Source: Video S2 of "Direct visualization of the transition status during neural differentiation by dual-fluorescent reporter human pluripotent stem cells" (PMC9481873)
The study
The authors used CRISPR-Cas9 to make human induced pluripotent stem cells with two fluorescent reporters, differentiate them into cortical neural cells, and use the colours to follow living cells in culture, in organoids and after transplantation.

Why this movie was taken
It belongs to the part on tracking individual reporter cells by time-lapse recording. The cells are from dual-reporter line T1, with no drug or knockdown mentioned, apparently in flat (2D) culture, filmed from day 12 to 13 of neural differentiation. Green is EGFP, added at the TUBB3 gene (a marker of neurons); red is TagRFP, added at the NGN2 gene (a marker of neurogenic cells). Both are joined through a self-cleaving P2A peptide, so they report expression of the gene rather than the position of its protein. Single panel, both colours merged. 12 min per frame; the printed clock runs from 0 to about 13 h 36 min. Scale bar 20 µm.

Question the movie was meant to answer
How do the colour, shape and position of individual reporter cells behave over time?

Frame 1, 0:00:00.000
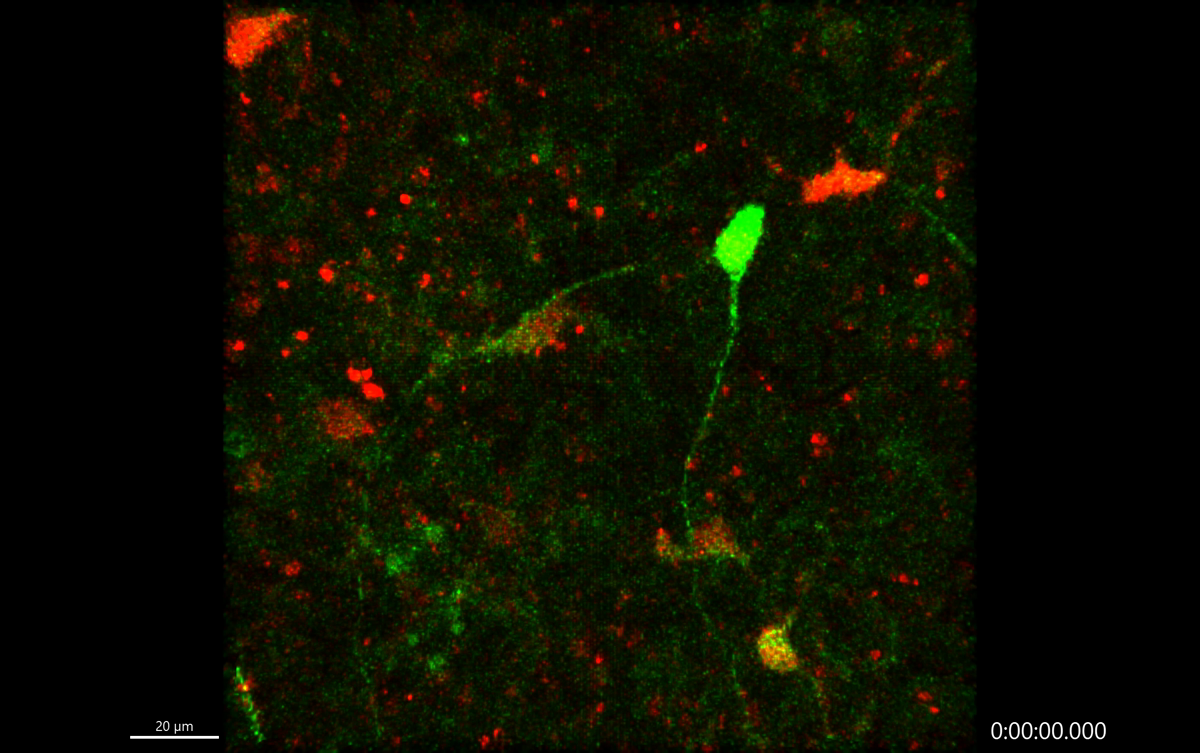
This culture captures human cortical progenitors turning into neurons. In cortical development, NGN2 rises transiently in cells committing to neurogenesis and helps switch on neuronal genes; TUBB3, a neuronal tubulin, follows as they differentiate. Because P2A releases the fluorophores from the native proteins, TagRFP and EGFP fill the cell and show its outline, but they mature with a delay and can outlast transcription, so each cell's mix reflects recent history as well as current expression. Filming will test whether single cells shift between reporters while changing shape and moving.

At day 12 the cells are out of step, sitting at different points along this path. One cell expresses EGFP strongly with little TagRFP; its tapered soma, about 15 µm long, sends out a single thin process for at least 60 µm, the shape of a young, polarised neuron, possibly migrating. Beside it, a TagRFP-dominated cell with short, irregular extensions is probably at an earlier neurogenic stage. Several cells carry both reporters, consistent with the transition: a small rounded cell, and an elongated soma lying along a fine EGFP-positive neurite that may belong to another cell. Most of the field shows little signal, so unlabelled neighbours probably surround them. The small TagRFP puncta may be reporter in lysosomes or cell debris. One frame cannot show direction of change.

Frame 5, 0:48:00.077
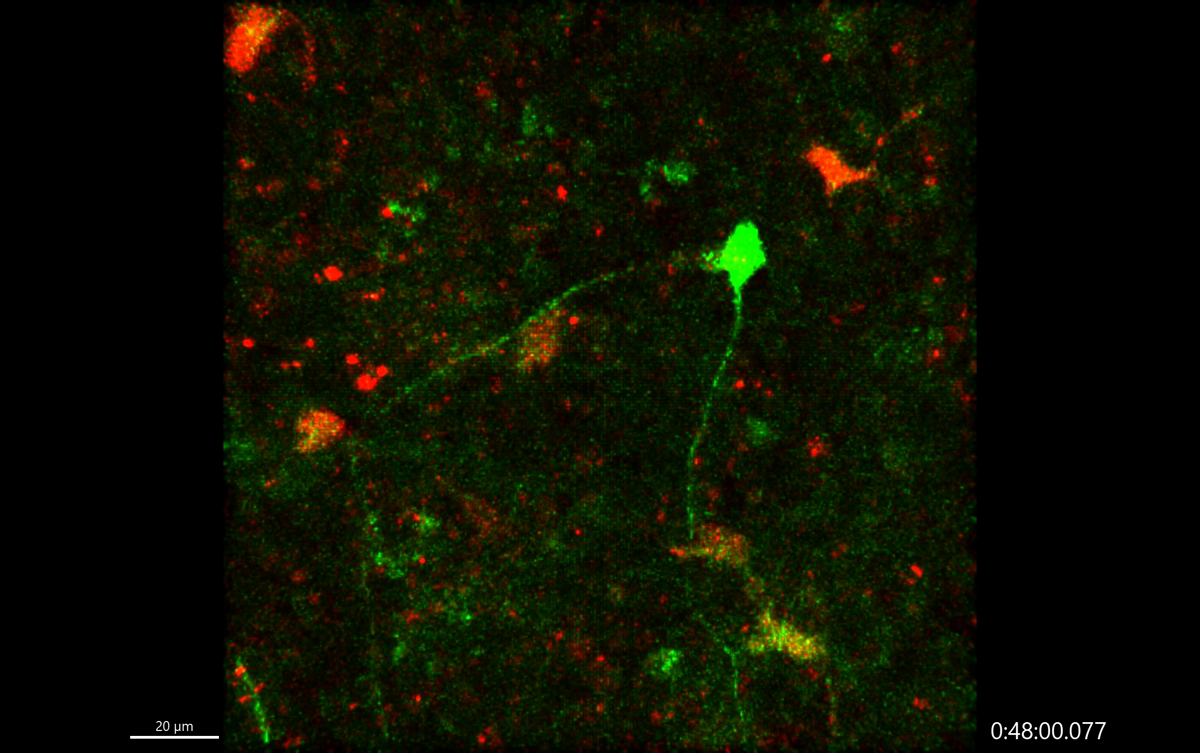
The cells are remodelling their cytoskeleton much faster than they change identity: within 48 min several shift shape or position, while no cell clearly switches reporter, as expected for stable, slowly maturing fluorophores. The EGFP-rich neuron keeps its long process, but its soma turns angular as a mottled EGFP-positive bulge, faint by 24 min, appears at its side. The bulge points along the fine neurite that runs past the TagRFP-bearing soma and nearly joins it, so it is probably a second EGFP-positive neuron coming into view against the first, rather than a new protrusion. The first soma also edges about 3 µm toward its long process, too little to call migration.

The neighbouring TagRFP-rich cell draws in the side facing that neuron and becomes triangular, and the small rounded dual-reporter cell spreads into an irregular, elongated form. Another dual-reporter cell moves about 6 µm and becomes more compact; its apparent EGFP gain could reflect focus. The TagRFP-bearing soma that lay along the fine neurite now sits beside it, so soma and neurite probably belong to different cells.

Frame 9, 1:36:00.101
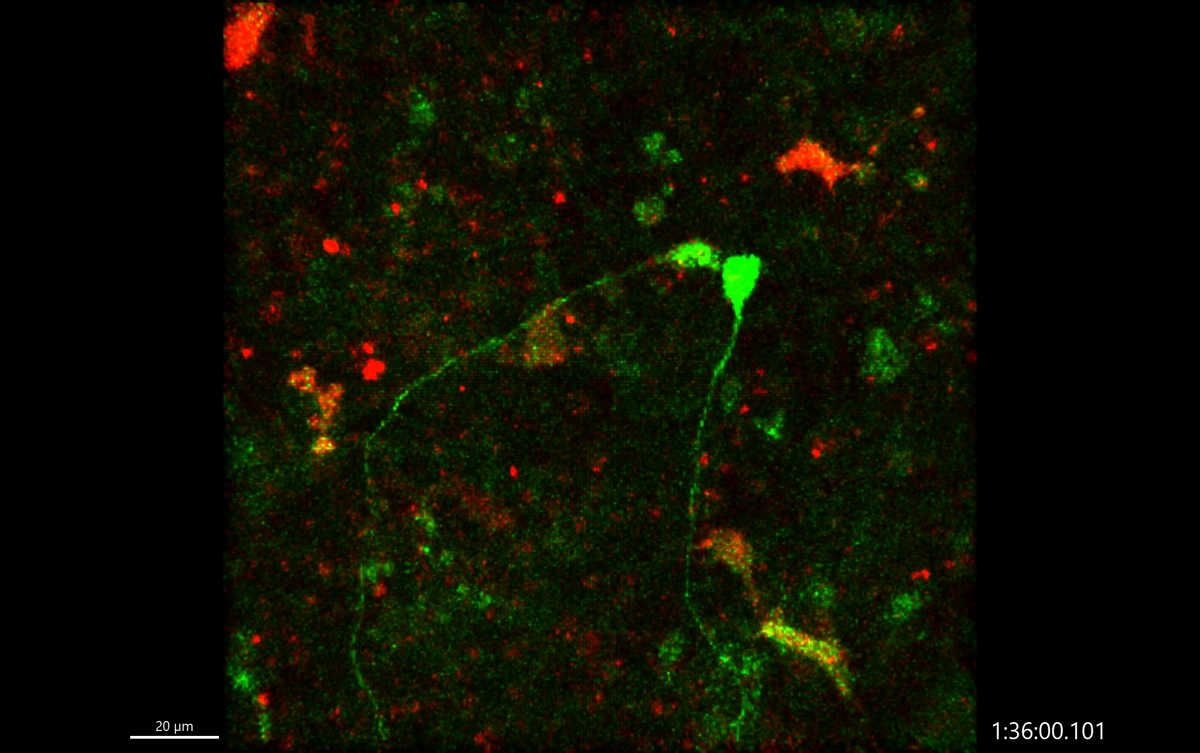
The long-process neurons now move their cell bodies, while reporter identity holds steady. The EGFP-rich soma rounds into a teardrop and advances about 5 µm into its process, continuing the earlier drift. This fits slow somal translocation, in which microtubule motors and actomyosin probably pull the nucleus toward a leading process, but a longer track is needed. A second EGFP-positive neuron separates from it: by 1:24 its mottled soma lies alongside, continuous with the long neurite that passes over the TagRFP-bearing cell.

The TagRFP-rich neighbour shifts about 5 µm away from its thin process, which could therefore be trailing. Farther off, a dual-reporter cell stretches from a patchy shape into a rod about 24 µm long.

Near the second neuron's neurite, a compact dual-reporter cell breaks into several lobes between 1:12 and 1:36. This suggests apoptotic fragmentation, although vigorous blebbing remains possible; if it is death, it could supply reporter-bearing debris.

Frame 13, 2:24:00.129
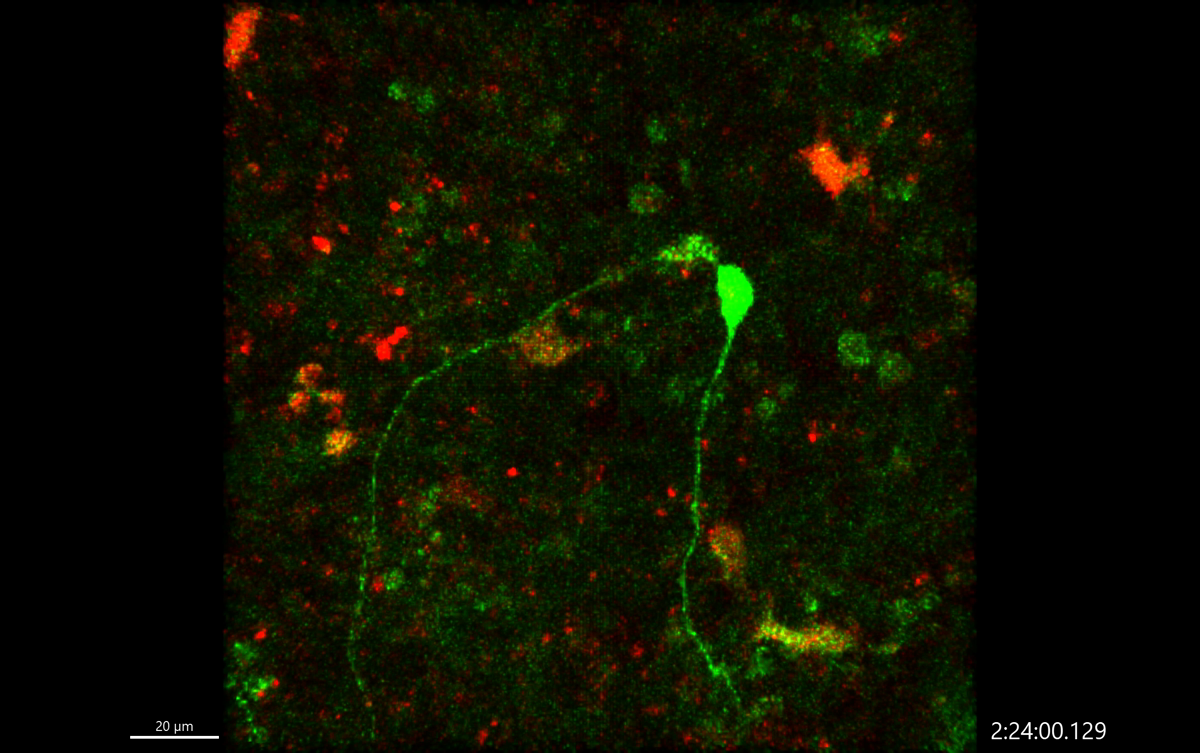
The EGFP-rich neuron keeps moving its soma into its long process, about 4 µm in 48 min. It has now held one direction since the start, which strengthens the case for slow somal translocation. Its flat rear rounds off while the front stays tapered, probably as actomyosin squeezes the rear and microtubule motors draw the nucleus forward. The second neuron's soma stays nearly in place, but the sharp bend in its neurite relaxes into a smooth arc, suggesting that an adhesion let go under tension.

The TagRFP-rich cell draws in its side facing the neurons and shifts about 5 µm toward its thin process, so calling that process trailing now looks wrong. Reporter balance stays steady.

Nearby, a weakly EGFP-positive body elongates and by 2:00 is two similar, rounded bodies that persist. This could be a division, but overlapping cells separating would look the same. The fragmenting cell briefly clusters, then separates into lobes again, still favouring apoptosis.

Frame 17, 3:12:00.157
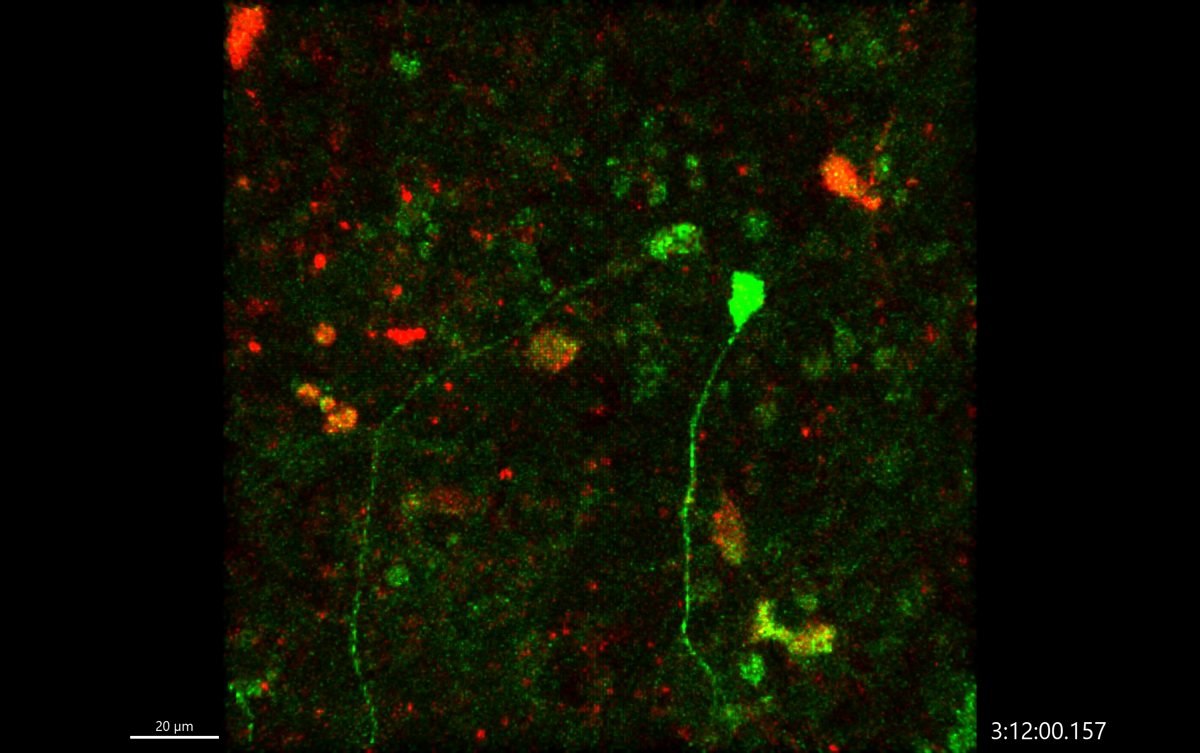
The EGFP-rich neuron pauses its advance. Its soma shifts about 3 µm sideways and becomes shorter and blunter, while its tapered front makes almost no progress down the process, so translocation is intermittent at best. The second neuron's soma moves away by about 4 µm and gathers into a compact oval, opening a gap where the two had touched. This may be loss of cell contact. Its neurite pulls nearly straight, then turns sharply beside the fragmenting cell, probably because tension is working against a remaining attachment there; the smooth arc was only temporary.

The TagRFP-rich cell rounds its soma but keeps a thick protrusion facing away from the neurons, with a thin process extending from it from 2:36. The dual-reporter rod gathers its mass at one end and raises a broad arm at the other, while another dual-reporter cell glides about 4 µm along the first neuron's process.

The fragmenting cell's lobes remain separate, rounded bodies, strengthening apoptosis. The possible daughter pair stays distinct until 2:48, then gives way to three or more small, faint patches, so two stable daughters are not supported, though loss of focus could also break them up. No cell switches reporter, but the rod leans further toward EGFP, its EGFP-to-TagRFP ratio rising from about 1.0 to 1.3.

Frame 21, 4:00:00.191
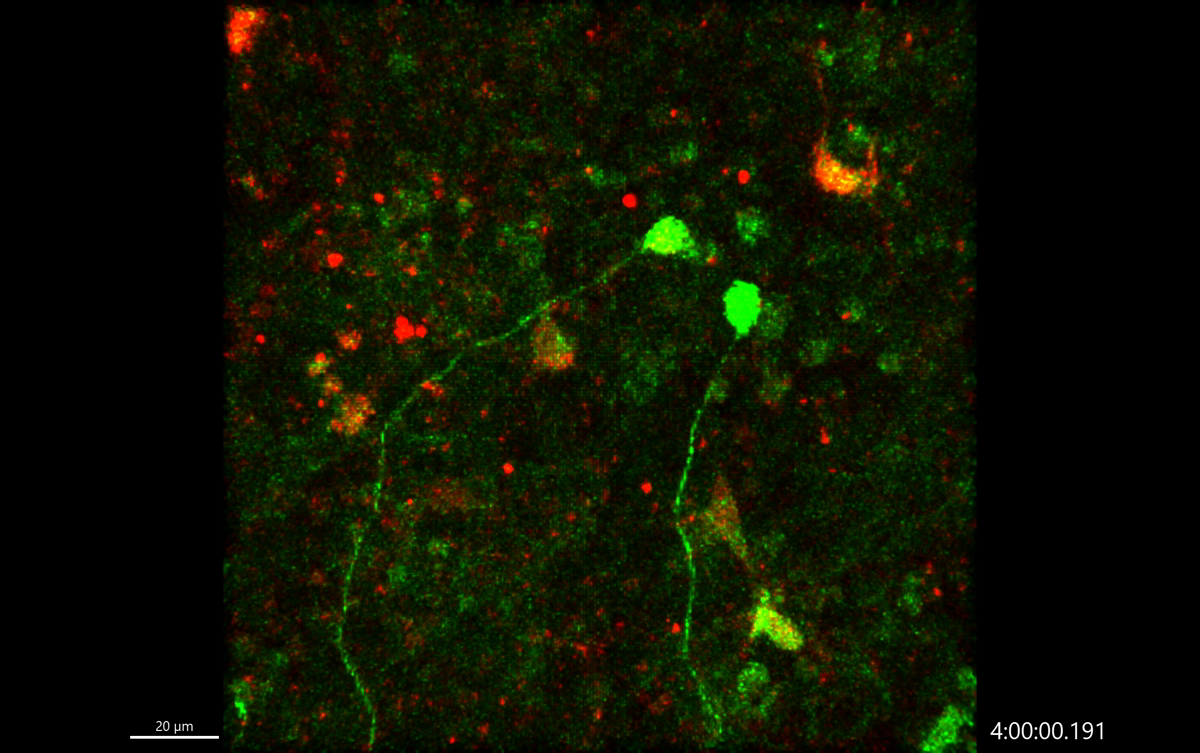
The TagRFP-rich cell is behaving like a multipolar cell testing directions, in contrast to the single-process neurons. Its soma bends from a rounded body into a crescent around a weakly EGFP-positive neighbour. The thin process on one side, still clear at 3:24, fades to traces by 3:36, just as another appears on the opposite side; that one is about 20 µm long by 4:00. Such turnover probably reflects local actin and microtubule remodelling before one process is stabilised. In developing mouse cortex, NGN2 promotes migration by inducing Rnd2, which neurons need to leave this multipolar stage (PMC3383999).

The EGFP-rich neuron rounds up and advances only about 2 µm, so its slow phase continues. The second neuron's mottled soma fills in and tapers into its neurite; both brighten together, which fits movement into focus better than a burst of TUBB3 expression. Its neurite bows again, indicating that tension fluctuates.

The dual-reporter rod withdraws one end by about 7 µm, while the dual-reporter cell beside the first process becomes triangular with a tail. The fragmenting cell's lobes spread and fade, supporting apoptosis. No cell switches reporter outright, but the TagRFP-rich cell's EGFP-to-TagRFP ratio climbs from about 0.28 to 0.39. This could be TUBB3 reporter starting to accumulate, although background EGFP also brightens slightly, so focus may contribute.

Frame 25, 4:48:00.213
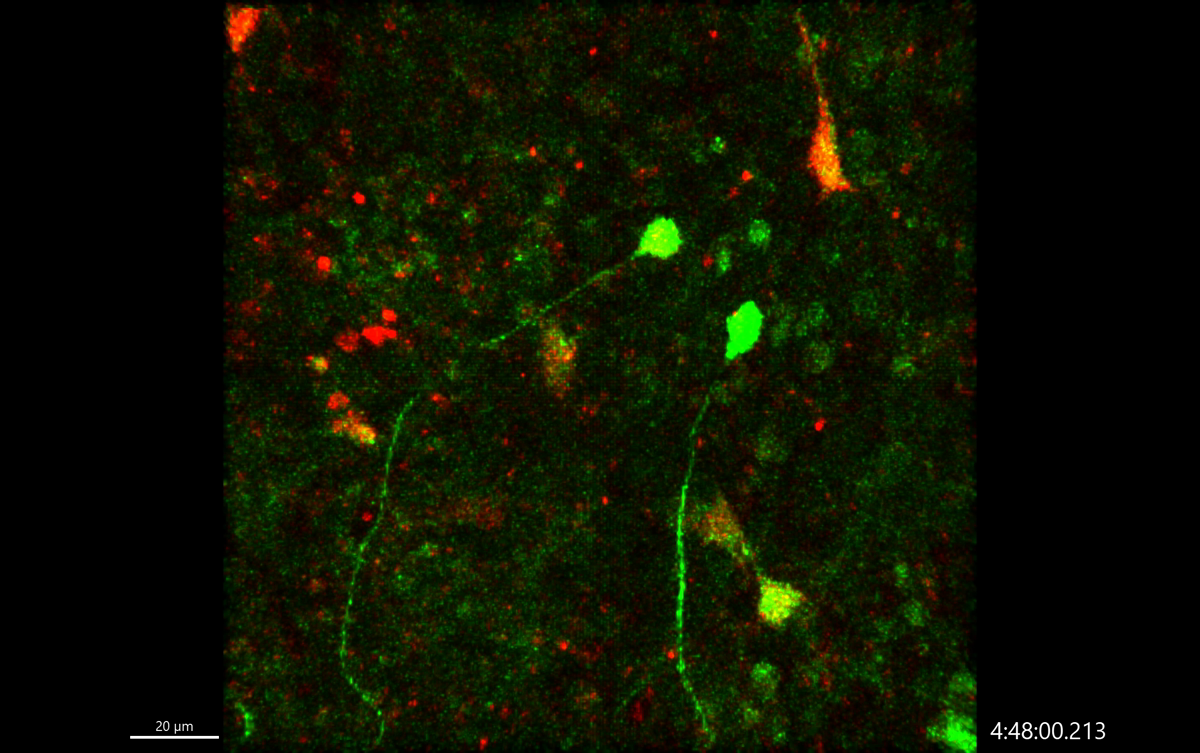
The TagRFP-rich cell is polarising: it swaps its crescent shape for one dominant process. The arm on the far side of its weakly EGFP-positive neighbour shrinks through 4:24 and is nearly gone by 4:36, while the opposite process, thin at 4:00, thickens at its base. The cell now tapers into it over about 40 µm, leaving a small foot behind. Probably microtubules are stabilised in the winning process while contractility clears its rival, a possible multipolar-to-polarised step, if it lasts. TagRFP still dominates, but the cell's EGFP-to-TagRFP ratio is now near 0.4, twice its opening value, while another TagRFP-rich cell at the field edge has stayed between 0.1 and 0.2. Polarising therefore goes together with a small gain in TUBB3 reporter instead of clearly preceding it.

The EGFP-rich neuron resumes translocation, its soma re-tapering and advancing about 5 µm into its process as the neurite's kink smooths. The second neuron barely moves; the gap in its neurite also appeared at 4:12 and closed by 4:24, so it probably reflects focus rather than severing.

The dual-reporter rod compacts into a polygon and shifts about 5 µm toward its tailed neighbour, whose tail appears to reach it.

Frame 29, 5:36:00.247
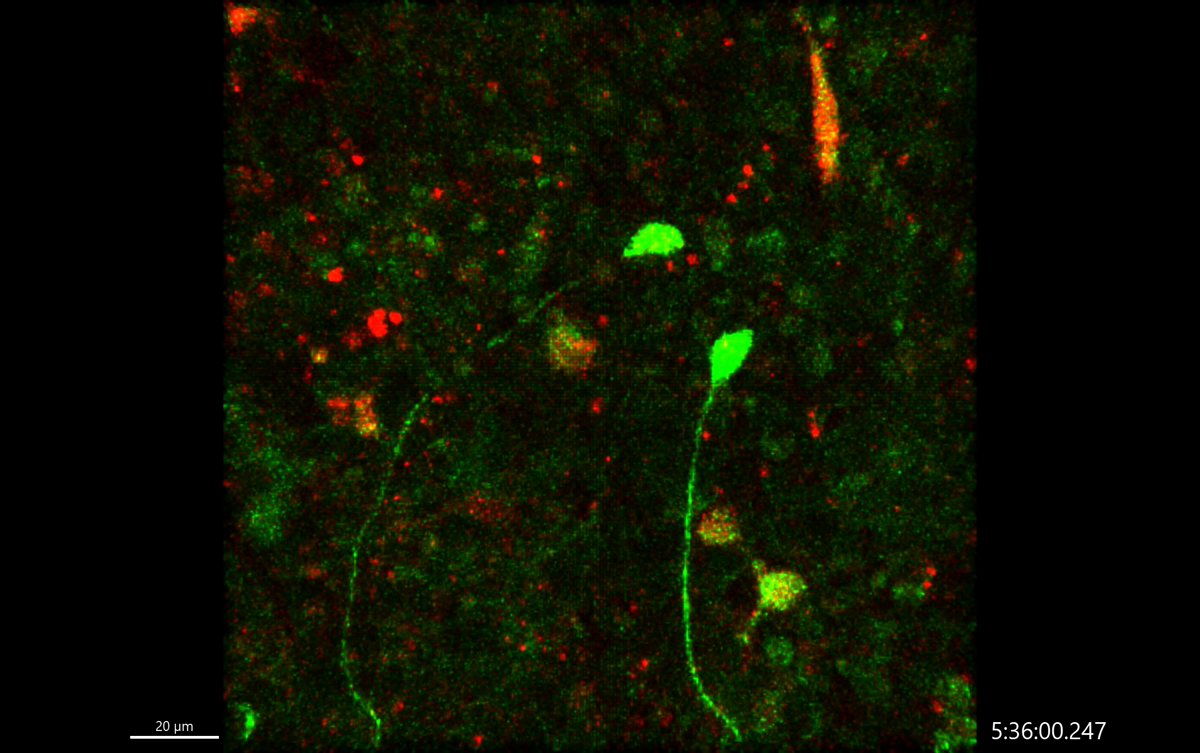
The TagRFP-rich cell now shifts its body into its dominant process. Its mass flows about 7 µm into that process, making a slim spindle, while the rear lags: a small trailing foot extends by 5:12 and is withdrawn by 5:36. The process has now persisted for almost two hours, supporting polarisation. TagRFP still dominates, and the EGFP-to-TagRFP ratio holds near the 0.4 it had already reached, so this movement adds no clear reporter change.

The EGFP-rich neuron translocates about 7 µm, mostly between 5:00 and 5:24, confirming a stop-and-go rhythm. Its rear is drawn to a point rather than rounded, suggesting pulling from the front against rear adhesion more than squeezing from behind. The second neuron stays put but reshapes, indenting on one side by 5:24, then tapering toward its neurite; the fading proximal neurite may be out of focus.

The tailed dual-reporter cell rounds up and loses its tail, ending the apparent contact. Its partner grows a process about 7 µm long with a swollen tip, possibly a small growth cone.

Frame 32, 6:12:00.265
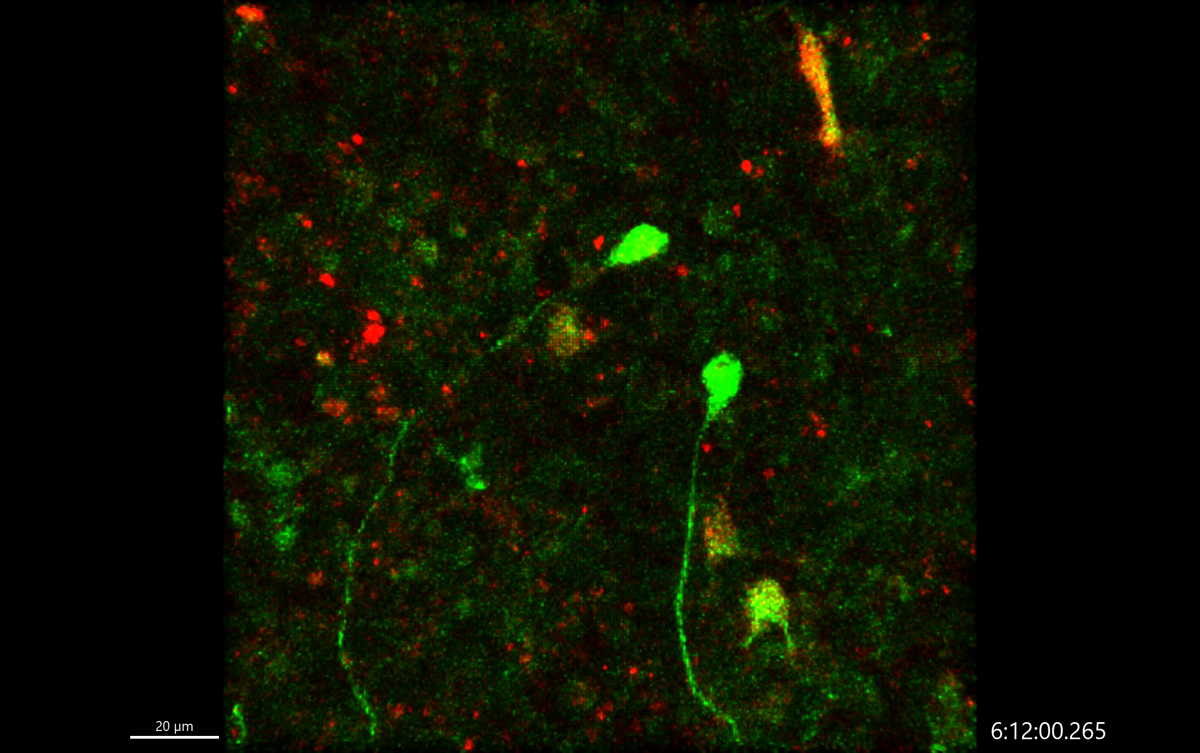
The EGFP-rich neuron lets go at the back and then moves forward. Its pointed rear is gone by 5:48, before most of the advance, and the soma then speeds up, covering about 6 µm in total. This supports the earlier idea of pulling against rear adhesion. By 6:12 a cone of cytoplasm fills the base of the process ahead of the rounded soma, resembling the swelling that precedes nuclear movement in other migrating cortical neurons (PMC5532600).

The second neuron, which had been drifting slowly, tapers and moves about 3 µm into its neurite. That neurite was nearly continuous at 5:48, so its gaps reflect focus.

The TagRFP-rich spindle trails a tail until 6:00, then draws it into a blunt end as its leading part thickens. It remains TagRFP-dominated, but its EGFP-to-TagRFP ratio rises again, from about 0.4 to 0.5.

The dual-reporter cell with the short process adds a second beside it by 6:12, so it remains unpolarised. The fragmenting cell's remnants scatter and lose EGFP more than TagRFP, probably because acidic lysosomes quench EGFP first.

